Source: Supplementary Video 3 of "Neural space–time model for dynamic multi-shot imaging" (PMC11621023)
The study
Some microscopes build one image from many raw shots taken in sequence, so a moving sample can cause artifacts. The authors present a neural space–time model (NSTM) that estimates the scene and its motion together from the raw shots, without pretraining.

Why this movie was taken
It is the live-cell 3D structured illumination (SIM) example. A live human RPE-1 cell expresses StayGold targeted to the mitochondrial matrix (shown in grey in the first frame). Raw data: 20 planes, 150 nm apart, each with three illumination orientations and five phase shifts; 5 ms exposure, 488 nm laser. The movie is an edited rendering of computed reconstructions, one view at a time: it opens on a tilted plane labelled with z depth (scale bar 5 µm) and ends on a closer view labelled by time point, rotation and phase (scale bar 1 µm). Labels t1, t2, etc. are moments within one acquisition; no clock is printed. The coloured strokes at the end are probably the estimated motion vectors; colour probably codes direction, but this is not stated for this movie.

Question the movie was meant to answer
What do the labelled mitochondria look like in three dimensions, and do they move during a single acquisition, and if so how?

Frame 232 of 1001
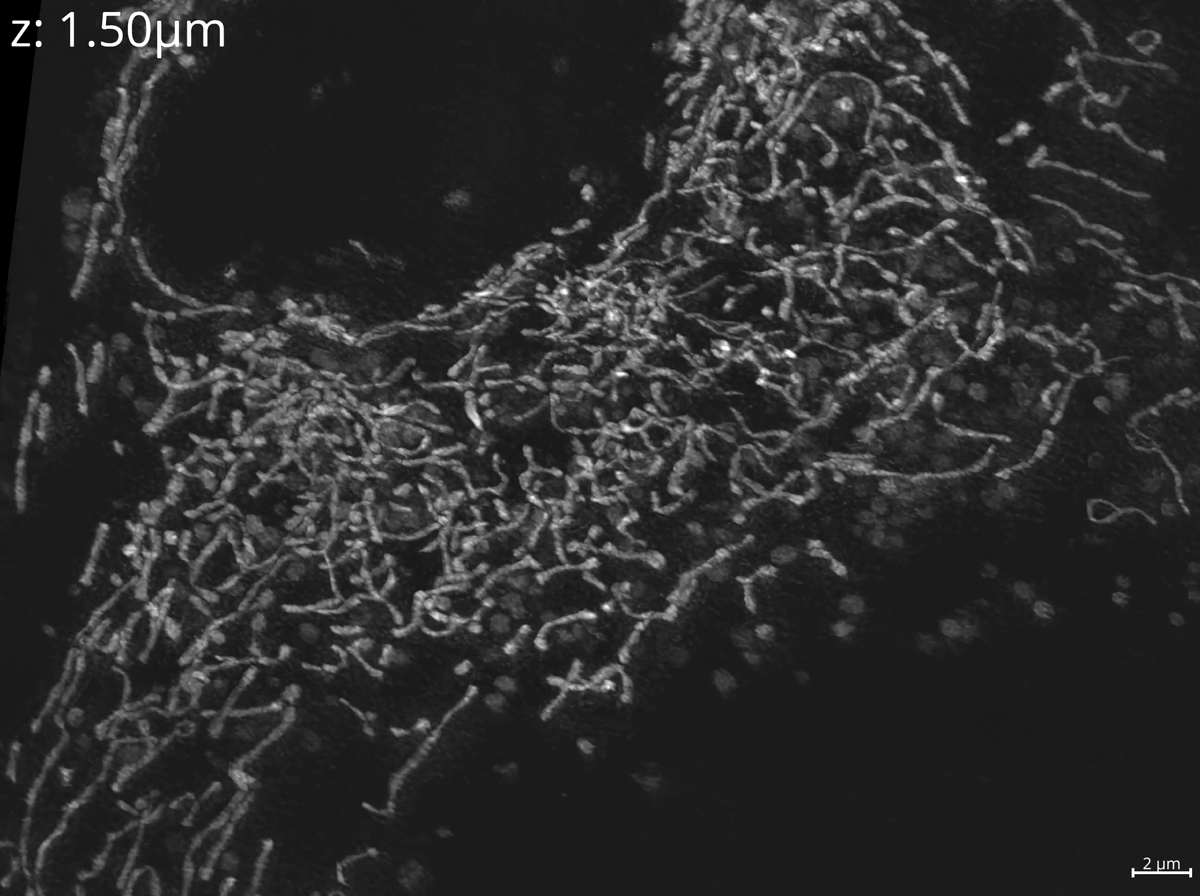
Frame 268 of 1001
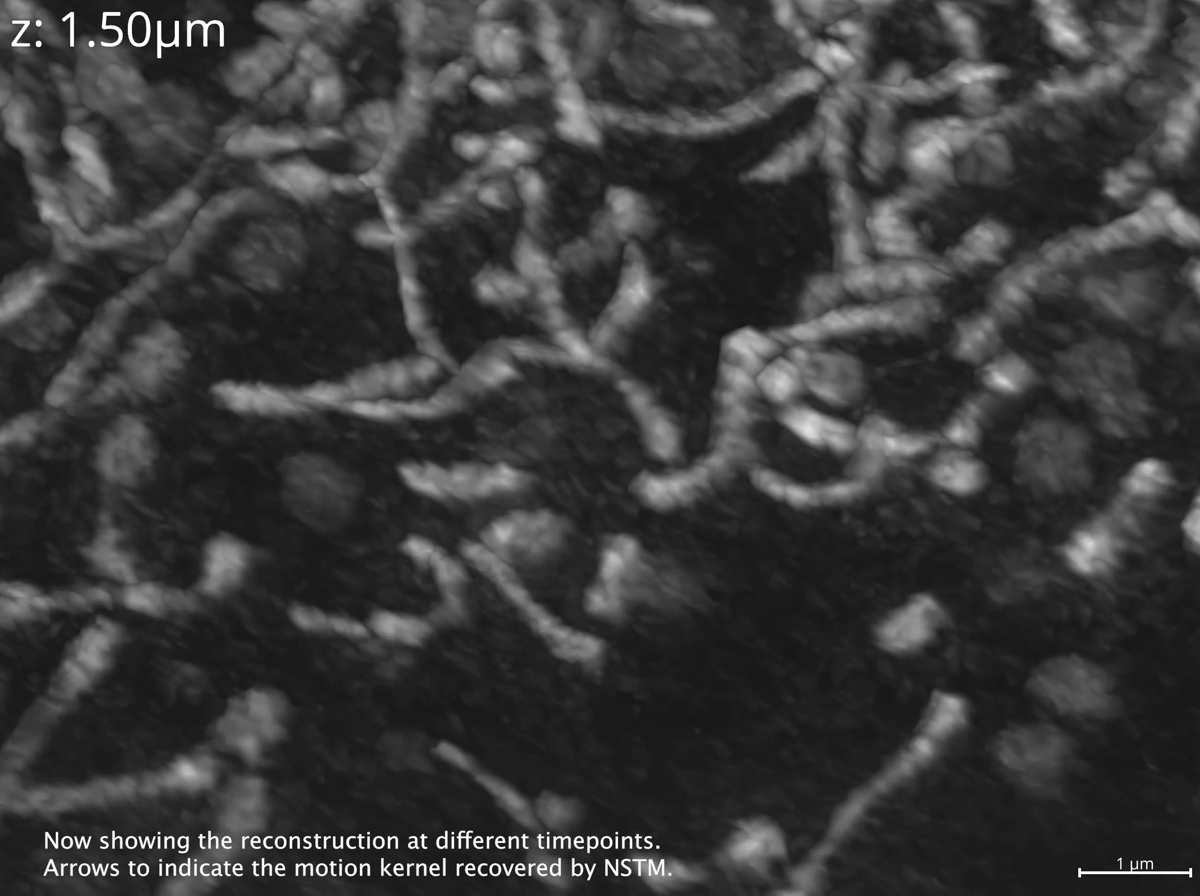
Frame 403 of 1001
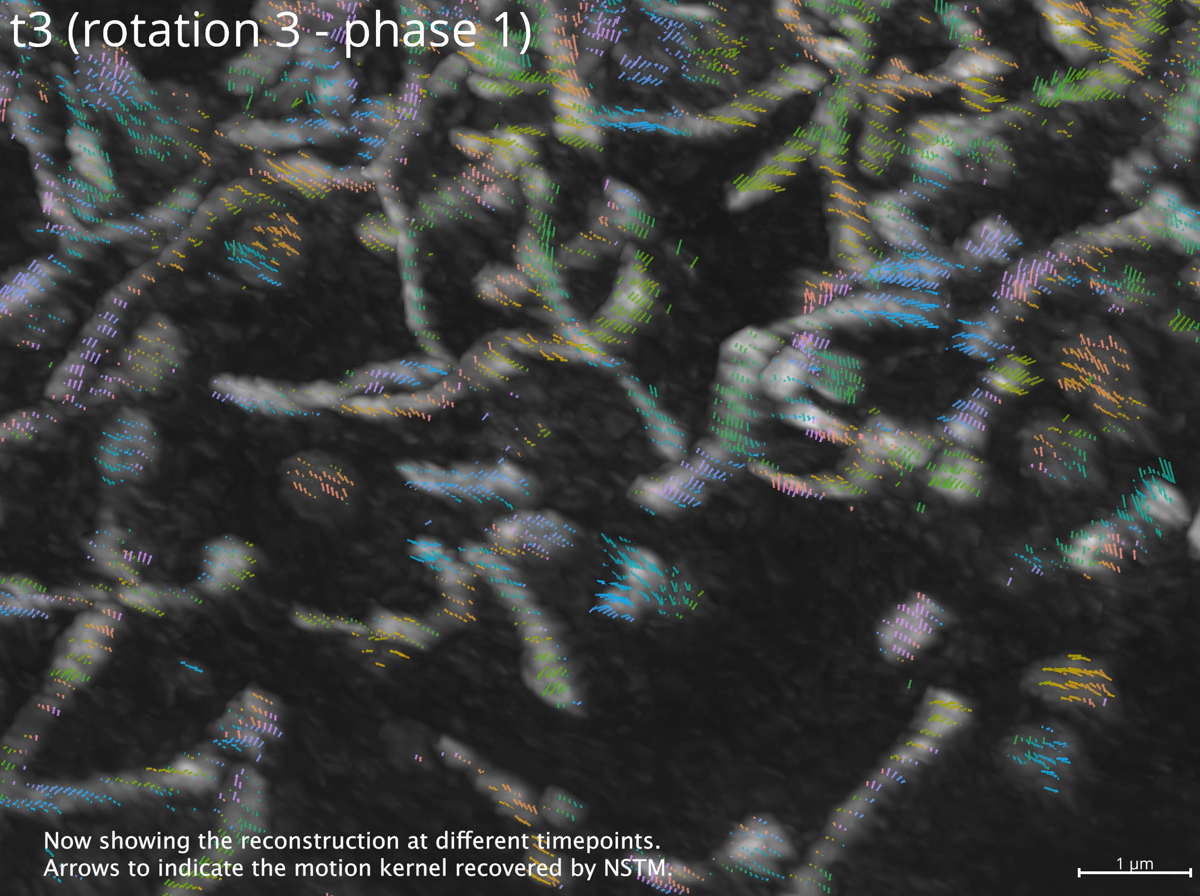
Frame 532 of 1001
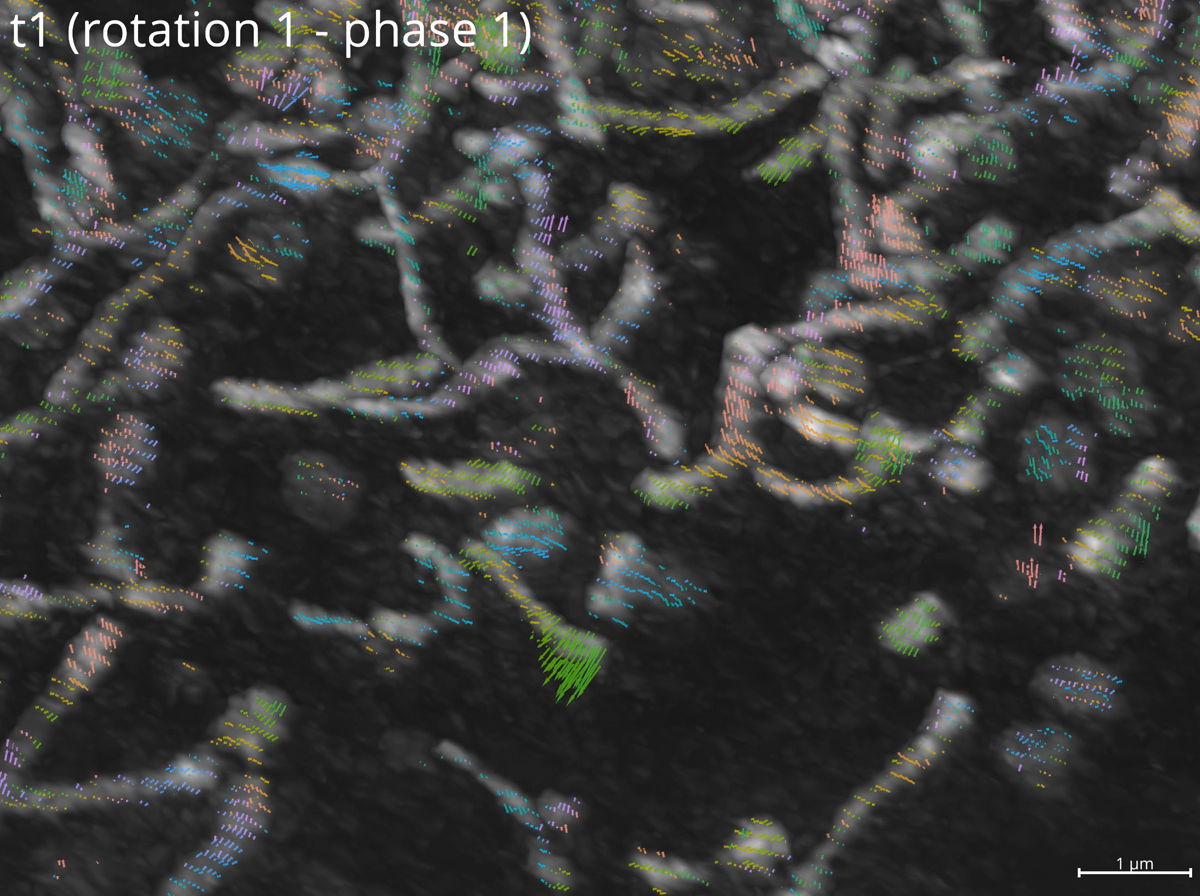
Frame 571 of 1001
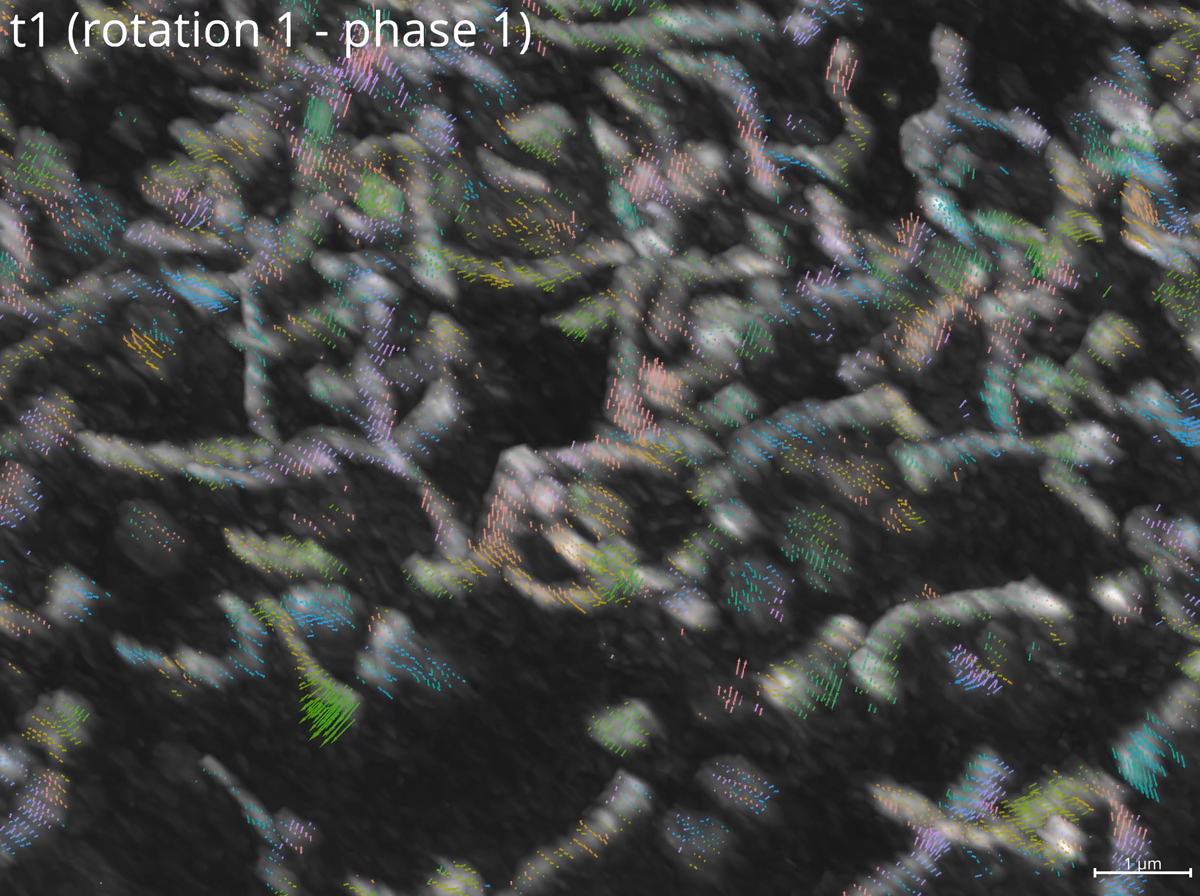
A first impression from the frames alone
The two halves of one dim round body move toward each other, then apart. Seen in the close-ups: during t1-t2 the two sides carry roughly opposed vectors. During t2-t3 they are opposed again, but with the directions exchanged between the sides. Using the arrowheads in later close views as a guide, this reads as compression followed by spreading. This differs from the earlier note that other round bodies shift as units. Inference: a soft, swollen organelle may be squeezed and relax, two touching bodies may jostle, or one body may rotate or change in depth. A weak, diffuse signal also makes the estimate vulnerable to orientation-dependent error.

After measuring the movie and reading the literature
Dim body's opposed halves: order was read backwards
One faint round body in a reconstructed live cell carries opposed motion arrows on its two halves that swap sides, but the picture shows a twist with stretching first and then a near-exact return, and the available data cannot tell estimation error from two overlapping bodies or a real twist.

The tests that would decide this, raw phase-summed images of the body, a fixed-cell control and a membrane marker, could not be run. What follows concerns one body, two displacement maps, one cell.

The first reader saw something that is in the pixels. A faint round body beside an oblique mitochondrial tubule carries opposed strokes on its two halves, and the colours swap sides in the next interval. The reading placed on it, squeezed then spread, does not survive measurement.

Calibrated against image displacement over hundreds of strokes, yellow-orange means leftward and cyan rightward. The halves therefore move apart between t1 and t2 and return by t3. The rendered long axis agrees: 83, 93, 83 px, with the short axis at 66-67 px. Curl (0.36, then -0.35) is about twice divergence (0.15, then -0.16), and the net change is small. Later frames are reverse playback. Width is not independent support, because every time point is one static scene warped by the estimated motion, and the published widefield panels appear to miss this body.

Strong curl in both intervals occurs in 1 of 10 objects, but sign reversal of both divergence and curl occurs in 4 of 10. Across the view, 51% of 2,241 matched cells reverse and 24% agree, more than shuffling gives. One deviant estimate at t2 would do this; so would real confined jiggling. Several measurements weaken the error reading: bright structures reverse as much as dim ones, the 41 faintest cells do not reverse, dark patches do not reverse in divergence or curl, and no strong preferred axis appears. Dense flow shows only weak reversal, and 4 of 5 ER acquisitions show no clear excess.

There may not be one body. The paper's top-down projection shows a second dim body beside the main one, coloured as if it shifted left at t2, and the rendered outline is notched. Camera moves did not separate the two.

My commitment, all inference: estimation error about 40%, two overlapping bodies about 30%, one body twisting and returning about 20%, the proposed squeeze under 5%, other about 5%. I file it as artefact because the first two together make a single deforming organelle unlikely, not because error is shown. The paper plots the area in Extended Data Fig. 4a but, in what I read, does not discuss it. The source was the only paper opened; abstract searches found no direct counterpart.

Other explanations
1. Two neighbouring bodies merged by the oblique view and moving separately, about 30%. For: Extended Data Fig. 4a, seen from above, shows a second small dim body beside the main one, red at its right and green at its left/bottom, as if it moved left at t2; the rendered outline is notched; the offset between coloured halves changes from (37,-10) to (19,-25) scaled px as the camera tilts. Against: hand registration is ambiguous, no split is seen at frames 221-241, and the offset change may be plain foreshortening. Untested: separate membranes.
2. One body really twists or shears and returns, with some stretch, about 20%. For: curl about twice divergence, largest of 10 objects; field-wide error signatures above are weak. Against: near-perfect return over three time points; no independent image; area rises about 14% at t2, which pure rotation would not give.
3. One soft organelle squeezed, then spread, as proposed, under 5%. Against: measured order is stretch then return, short axis unchanged, curl dominant.
4. Other, about 5%, such as change of depth: no z displacement could be measured from the rendering.
Looping playback explains later repeats but not the two distinct maps.

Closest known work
Nearest paper opened: PMC11621023, the source. Same data; it plots the area and states the model's limits; it does not, in what I read, discuss opposed halves. It was the only paper opened. What is left as new is one undiscussed vector pattern on one object, with no established cause.
Seen only as search abstracts, not opened: PMC8943179 (3D SIM of mitochondria-derived vesicles and lysosomes in live or fixed H9c2 cells; similar objects, no motion within an acquisition); PMC13192729 (matrix-volume change by dark-field imaging; swelling, not opposed motion); PMC8394768 (anti-persistent endosome tracks; whole particles).
Searches on shape fluctuation, SIM motion artefact, vesicles, matrix contraction and anti-persistent motion gave no direct match; titles and abstracts only.

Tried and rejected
Reading direction from stroke taper supported the original order but was overturned by calibration. A large flow job returned nothing and was rerun on a smaller crop. Preferred stroke axis as an illumination signature: weak (axial R 0.06, 0.11). Dimness as the driver of reversal: not supported, bright cells reverse as much and the faintest do not. Reversal of affine terms in dark patches: absent. Dense-flow reversal: weak, -0.06 to -0.18. Camera parallax and the early z sweep did not settle one versus two bodies. ER arrows, observed/shuffled mean cosine: 0.15/0.20, 0.01/0.00, -0.13/-0.09, 0.13/0.03, -0.39/-0.04.

